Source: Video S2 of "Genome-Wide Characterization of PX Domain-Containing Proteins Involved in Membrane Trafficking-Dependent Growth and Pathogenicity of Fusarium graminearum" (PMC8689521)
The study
The authors identify the PX domain-containing proteins of the wheat pathogen F. graminearum, a filamentous fungus, tag them with GFP to see where they are in the cell, and delete their genes to test what they do. One of them, FgBem1, a scaffold protein with two SH3 domains, a PX domain and a PB1 domain, is studied in more detail.

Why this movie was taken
It follows full-length FgBem1 over time in a living vegetative hypha while a septum (cross-wall) develops. No drug treatment is mentioned. FgBem1-GFP (green) shows the protein; LifeAct-RFP (red, labelled "Life-actin-RFP") binds F-actin. Panels: top left FgBem1-GFP, top right LifeAct-RFP, bottom left DIC (transmitted light), bottom right merge of the channels. Confocal microscopy of a strain grown on CM agar for 2 days. The printed clock runs from 0 to 24 min; the methods state one image every 2 min, but the file seems to hold more distinct frames, so rely on the clock. Scale bar 2 µm.

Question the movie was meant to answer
Where and when are FgBem1 and F-actin seen during septum development, and how do their signals compare over time?

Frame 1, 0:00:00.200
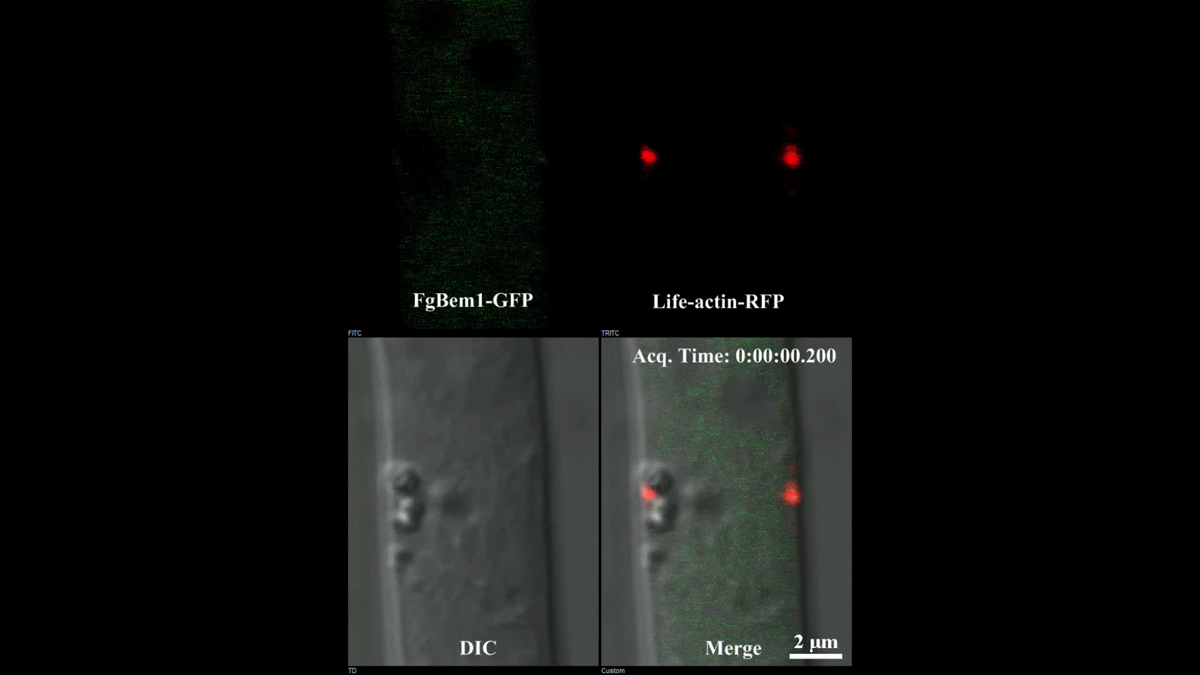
This hypha of *Fusarium graminearum* is about to divide its shared cytoplasm with a septum. In filamentous fungi generally, formins and myosin assemble an actin ring at the cortex; the ring constricts while vesicles deliver membrane and wall-building enzymes such as chitin synthase behind it, so the cross-wall grows inward, usually leaving a central pore. FgBem1 is a scaffold; its yeast relative links Cdc42, its activator and effector kinases, and the PX domain can bind phosphoinositides in membranes. The experiment asks whether FgBem1 comes to the septum with the actin ring, before it or after it.

Here the actin ring is already assembled and still wide: LifeAct marks two compact foci facing each other at the lateral cortex, about 5 µm apart, as expected where one optical plane cuts a ring. DIC shows no cross-wall between them, so ingrowth has hardly begun, if at all. FgBem1 is mostly diffuse in the cytoplasm and excluded from rounded compartments, probably vacuoles; at most a faint speck lies near one actin focus, barely above noise. Actin therefore marks the site before clear FgBem1 enrichment. The refractile granules beside one focus could be lipid droplets or Woronin bodies, but are unlabelled.

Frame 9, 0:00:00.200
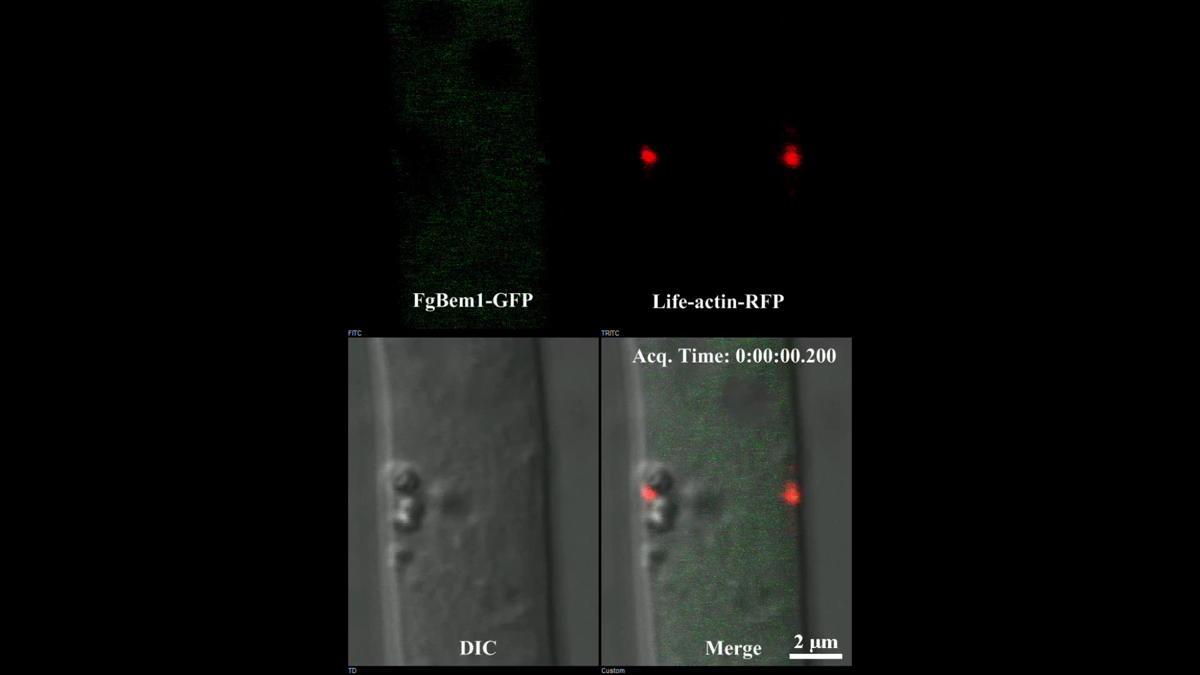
The hypha has not moved on: the clock still reads 0:00:00.200, so this is the same instant held on screen, with the actin ring at full width and no cross-wall in DIC. The unchanged LifeAct foci therefore cannot be read as a ring pausing before constriction. Likewise, the faint FgBem1 speck near one actin focus is the same weak signal seen again, not independent evidence that the scaffold is being recruited there. The starting state stands: F-actin is concentrated at the septation site while FgBem1 remains mostly cytoplasmic.

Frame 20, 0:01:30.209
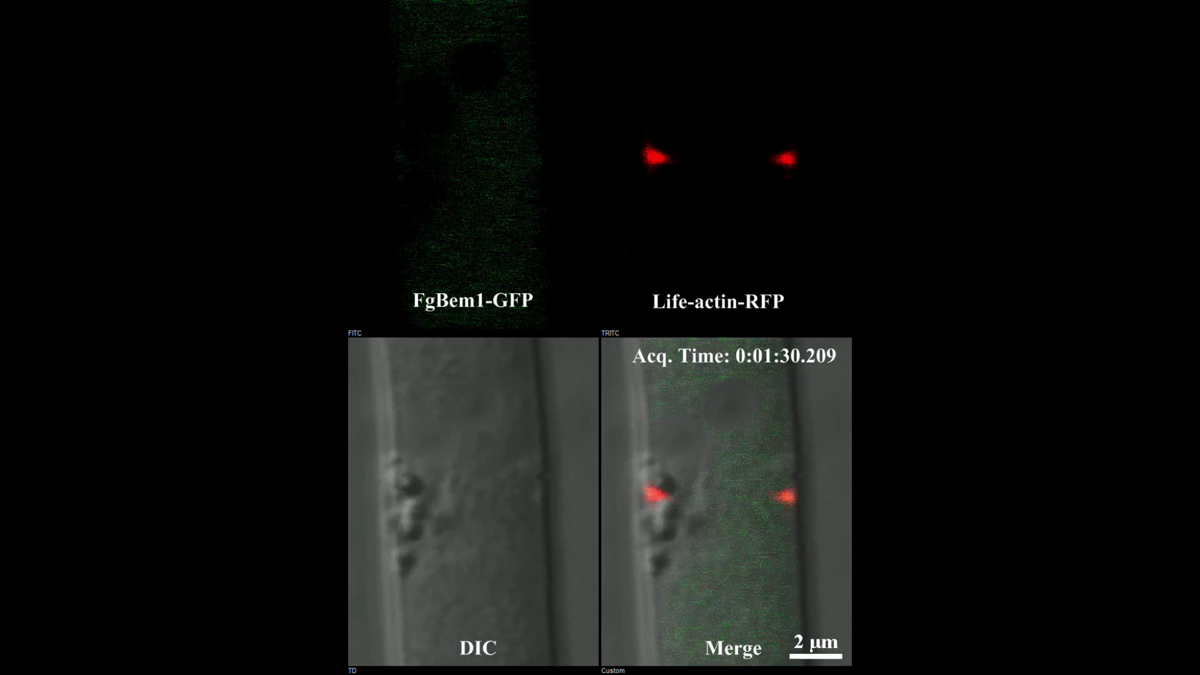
The actin ring has begun to close. Over about 90 s each LifeAct focus has changed from a rounded spot into a wedge pointing toward the hyphal centre. The gap between their inner edges has shrunk from roughly 4.7 to 3.8 µm, with the wedge beside the granules extending further. Symmetrical closure of a cut ring explains this better than drift, which would move both foci the same way. Myosin pulling on the filaments, together with actin turnover, probably drives it.

F-actin still reaches back close to the side wall, so its inner edge has advanced without the whole signal detaching. The faint actin flanking one focus along the cortex has largely gone, perhaps gathered into the ring or disassembled. DIC shows only a slight irregularity at that wall, not a clear septum.

FgBem1 remains mainly cytoplasmic. Faint specks at the cortex near the actin foci could be early recruitment, but are barely above noise. Constriction thus starts before clear FgBem1 enrichment.

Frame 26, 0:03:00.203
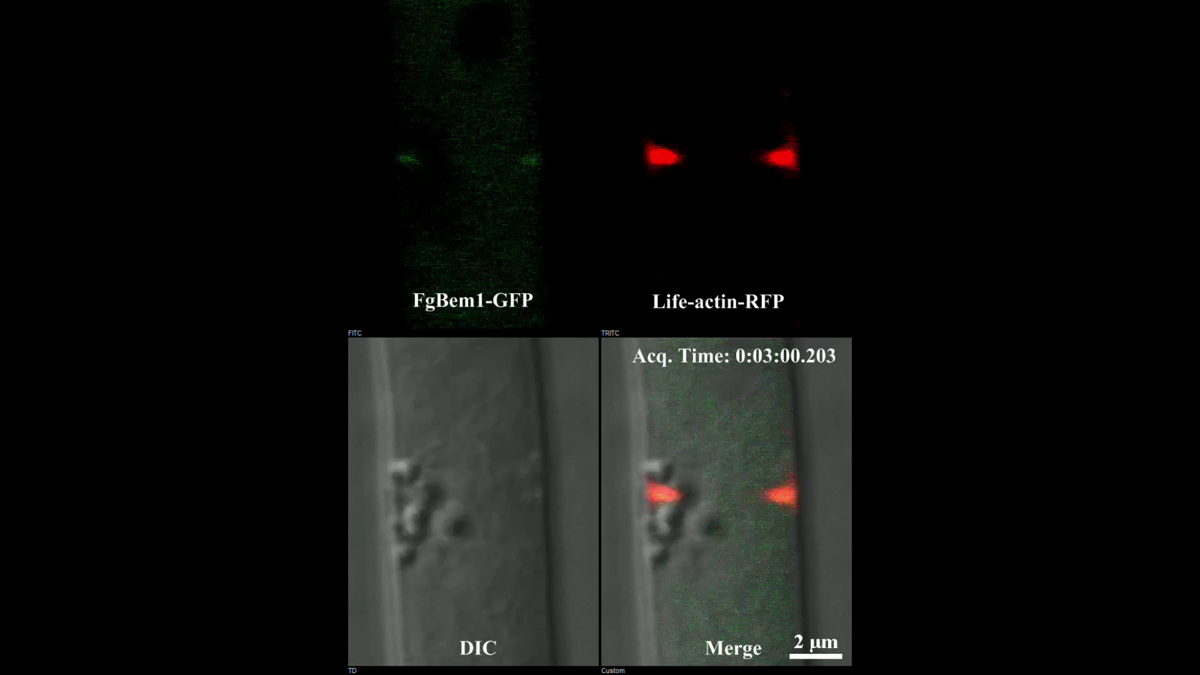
FgBem1 has now joined the septation site while the actin ring is still closing. Two short FgBem1 patches stand above the cytoplasmic haze, facing each other within the LifeAct wedges, near the side walls and behind the wedge tips. This makes the earlier faint specks more likely to have been the start of recruitment. Bleed-through of the brighter actin signal is possible but seems unlikely, since strong actin foci earlier had little matching FgBem1 signal. What docks the scaffold there is not shown; in the same study's movie of FgBem1 lacking its PX domain, the shortened protein still gathers at closing septa, so partner proteins or other membrane contacts must be able to bring it in without PX-lipid binding.

The gap between the actin wedges has narrowed from about 3.8 to 3.1 µm. F-actin has also become thicker and brighter while staying rooted at the wall, with a faint flare along the cortex beside one wedge. Filaments are therefore probably being added as the ring constricts, rather than an existing ring only shrinking. DIC still shows no clear cross-wall. The granules have rearranged and partly spread inward, their role unclear.

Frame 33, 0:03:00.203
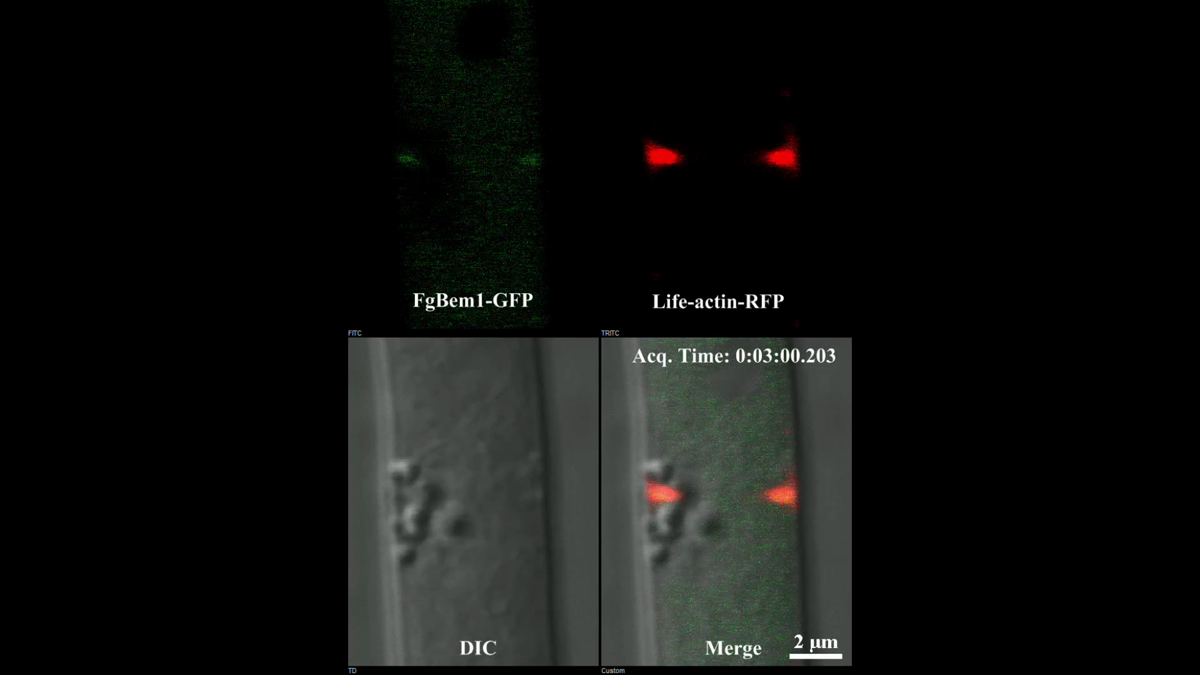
The hypha is at the same instant as before: the clock still reads 0:03:00.203, and the LifeAct wedges, the two FgBem1 patches and the granules all keep their form and position. The steady gap of about 3.1 µm between the actin wedges is therefore not a pause in constriction, and the persistence of the FgBem1 patches says nothing about how stably the scaffold is bound. It is the same weak signal shown again, so it neither strengthens nor weakens the case for recruitment.

The state to carry forward is a partly closed actin ring with a small amount of FgBem1 near its outer, wall-side part, most of the scaffold still in the cytoplasm, and no clear cross-wall in DIC. If FgBem1 belongs to the ingrowing membrane, its patches should lengthen inward as the ring closes; if it only marks the cortex, they should stay at the side walls.

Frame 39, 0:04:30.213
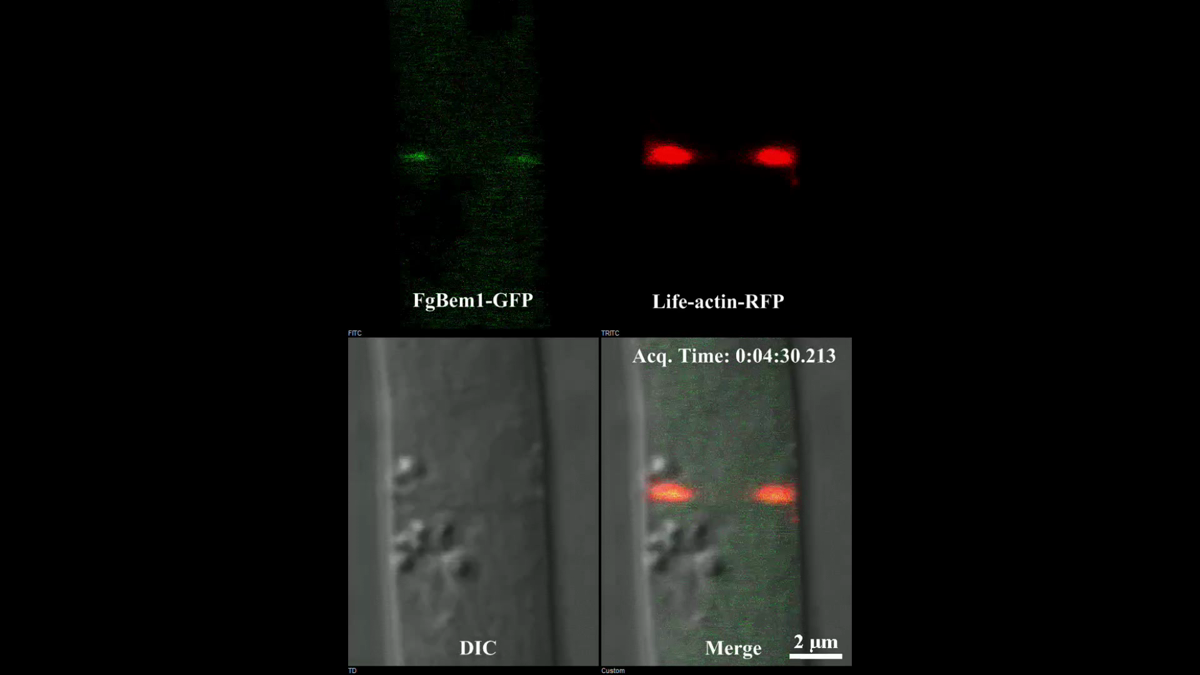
The septum site is closing at a steady pace, and FgBem1 is now moving inward with it. The gap between the LifeAct wedges fell from about 3.1 to 2.2 µm in 90 s, much as in earlier intervals. The densest F-actin has shifted off the side walls, turning the wedges into spindles with weaker wall-side tails. Filaments are probably being lost or released at the rear while they concentrate at the leading edge.

The FgBem1 patches have become brighter and lengthened inward into thin streaks that end slightly behind the actin tips. This favours the scaffold sitting on the ingrowing membrane rather than marking only the cortex, although faint bleed-through could still add to the signal.

The granules have cleared the division plane, most now lying to one side, perhaps displaced by the ingrowth or carried by cytoplasmic flow. The cortical flare has gone, and a small actin spot on the other side could be an endocytic patch. DIC shows at most a faint line, not a definite cross-wall.

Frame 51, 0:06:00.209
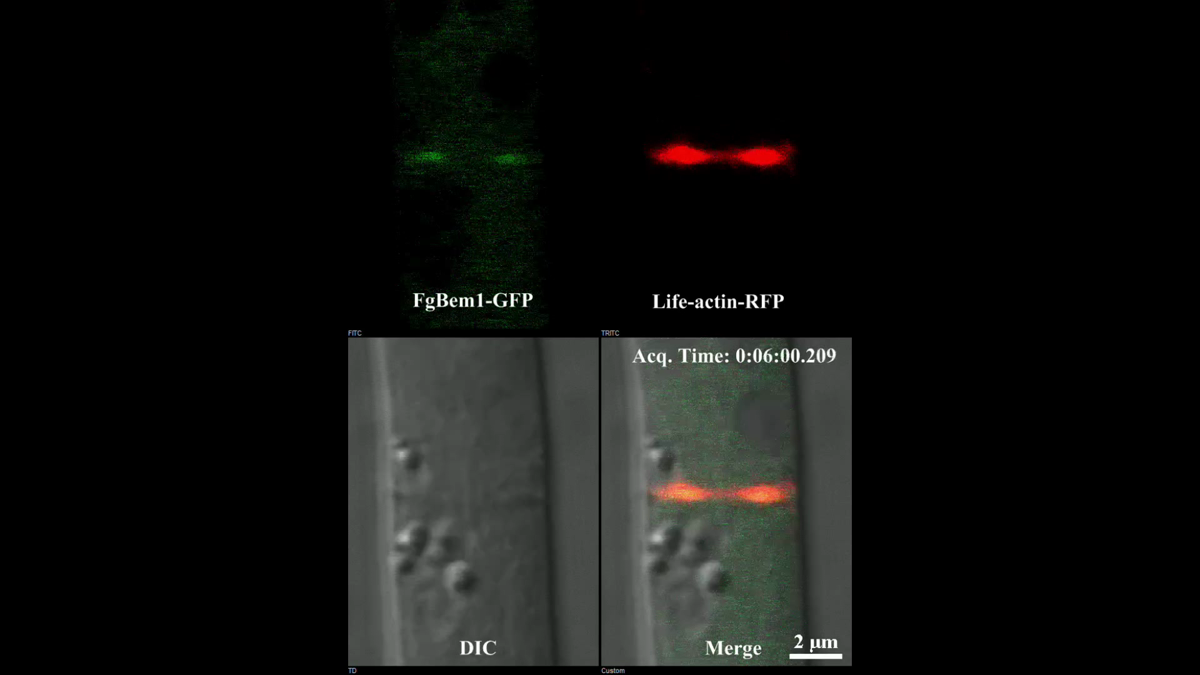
The septum site is well into closure, and FgBem1 is travelling inward with the actin ring. The gap between the dense LifeAct cores shrank from about 2.2 to 1 µm in 90 s, no slower than before. Dimmer actin now bridges the gap, but this need not mean the ring has closed: as it narrows, its upper and lower arcs fall closer to the focal plane and would blur across the opening.

The FgBem1 peaks moved from about 4.2 to 3 µm apart and lie over the actin cores, with only faint signal trailing to the side walls. This refines the earlier reading: most of the scaffold seems to follow the ring or the membrane's leading edge, rather than coating the whole ingrowth. Such close overlap also makes bleed-through harder to exclude.

DIC now shows short, faint lines reaching in from the side walls at the division plane, probably the first visible cross-wall. The small cortical actin spot has gone, and a round FgBem1-free compartment, probably a vacuole, has appeared nearby.

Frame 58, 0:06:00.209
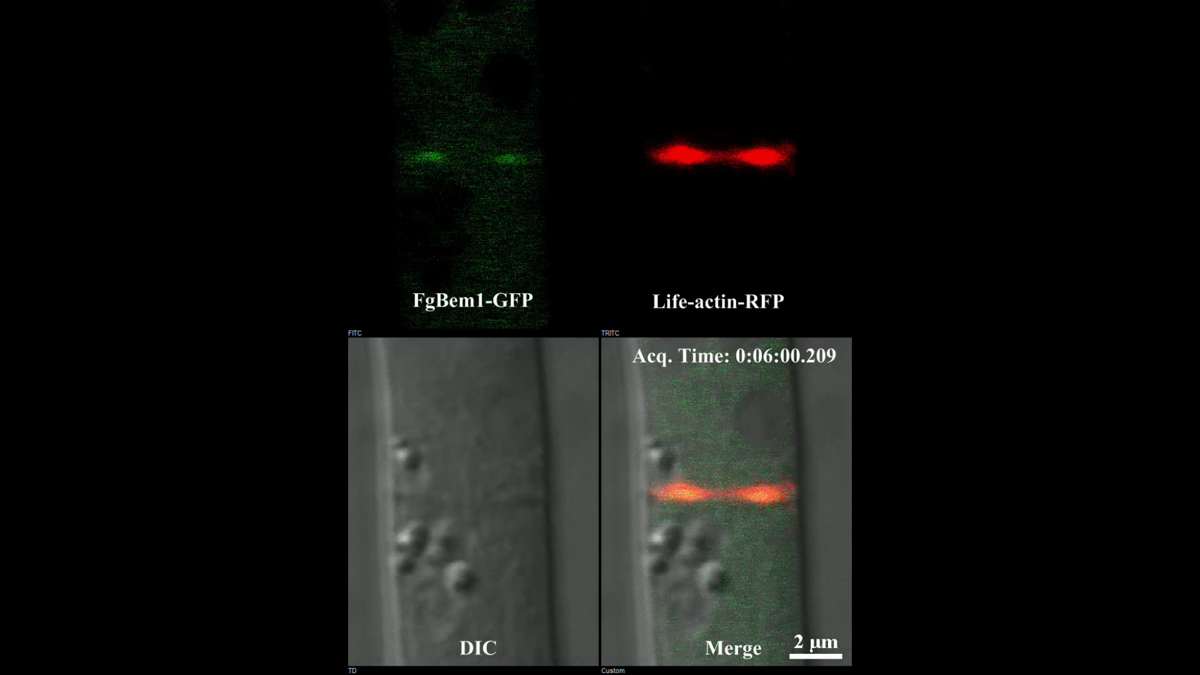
The hypha is still at the same instant, with the clock at 0:06:00.209 and the actin cores, FgBem1 peaks, faint cross-wall lines and granules all unchanged. The steady gap of about 1 µm between the LifeAct cores is therefore not a stall in constriction, and the slightly cleaner outline of the probable vacuole comes from video compression.

The state to carry forward is a nearly closed actin ring with FgBem1 concentrated over its two cores and little or none above the cytoplasmic haze in the dim actin bridge between them. That absence does not settle the bleed-through question, because bleed-through from such weak actin would also be invisible. The next steps could: if FgBem1 stays at the septum after F-actin fades, it is bound there independently of actin, probably to the new membrane; if both fade together, the scaffold more likely depends on the ring.

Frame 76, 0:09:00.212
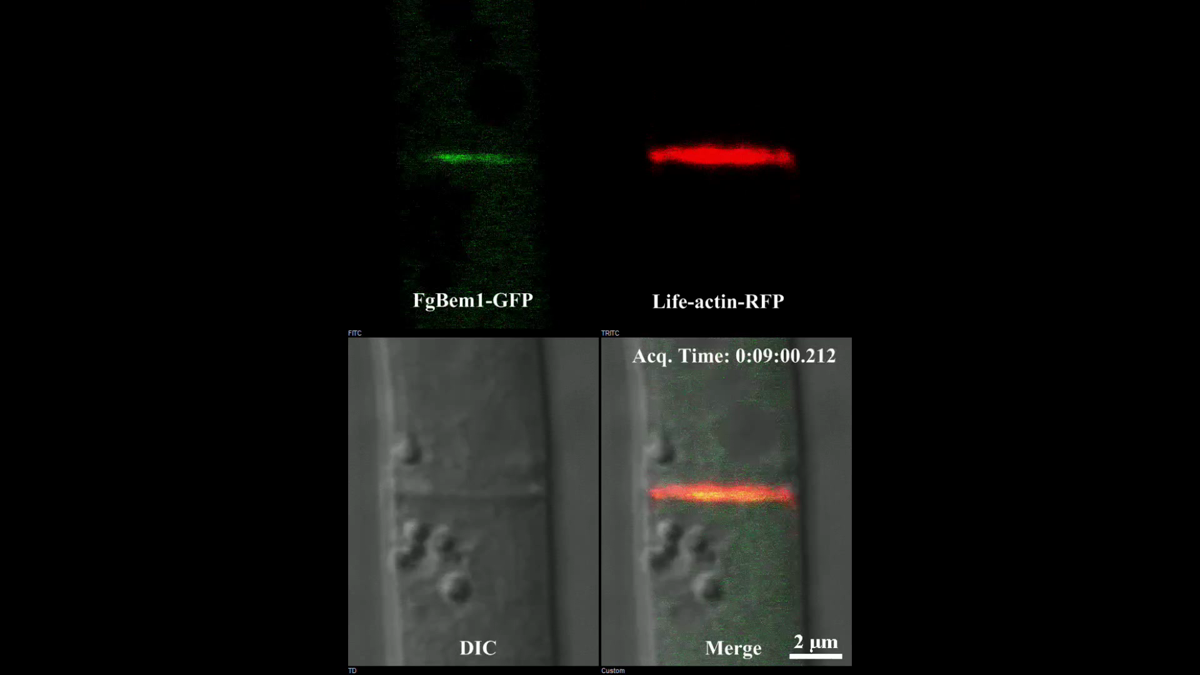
The septum site is nearly closed, but a small opening probably remains. The paired FgBem1 peaks moved from about 2.9 to 2.1 µm apart by 7.5 min and stand about 1.4 µm apart now, still with a dimmer stretch between them, so the ring or membrane edge that carries the scaffold has not yet met in the middle. LifeAct can no longer show this, because its signal is saturated and forms one band. DIC shows a continuous line between the side walls, so wall building has kept close behind the ring, although wall above and below the focal plane could blur across a narrow gap.

FgBem1 now lies as a bright, thin line over the middle of the septum, about 3.5 µm long with its faint ends. More scaffold seems to have been recruited there since 6 min, since its signal has risen while the cytoplasmic haze has dimmed, although bleaching may contribute to the dimming. LifeAct spans the full width, thickest centrally, but FgBem1 is weak near the walls where actin is still strong. That argues against simple bleed-through and favours scaffold on the newest membrane.

The strong wall-side actin also weakens my earlier idea that filaments are simply lost behind the advancing edge; some persist or reassemble along the septum.

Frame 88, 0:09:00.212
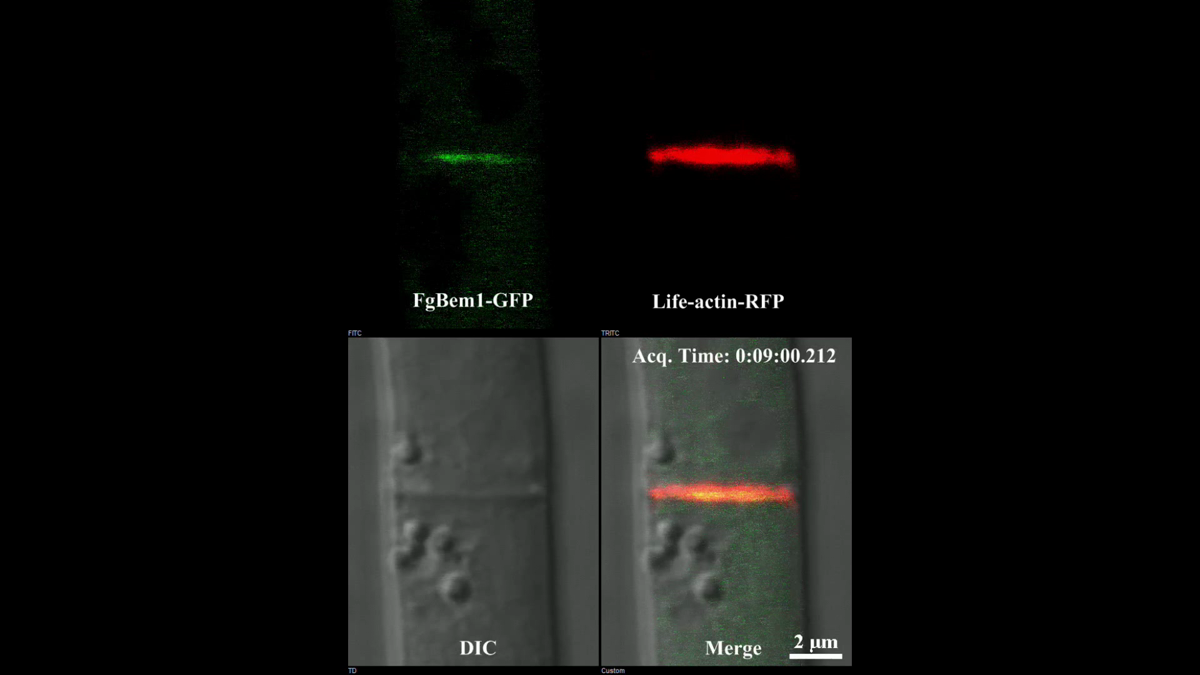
The hypha is still at the same instant: the clock remains at 0:09:00.212, and the septum, the actin band, the FgBem1 line and the granules are all unchanged. The persistence of F-actin across the full width of the septum therefore says nothing about how long filaments last behind the closing edge, the dimmer stretch within the FgBem1 line does not show that closure has stalled, and the steady line says nothing about how stably the scaffold is bound.

The state to carry forward is a cross-wall visible from side to side in DIC, F-actin along all of it, and FgBem1 concentrated over its middle, with two peaks about 1.4 µm apart, where the ring is closing last. What happens next can separate the remaining explanations. If FgBem1 stays central after F-actin fades, it is probably held by membrane or proteins around a pore; if it spreads toward the side walls, it probably lines the whole septal membrane; if both fade together, its retention probably depends on actin or on the closing process itself.

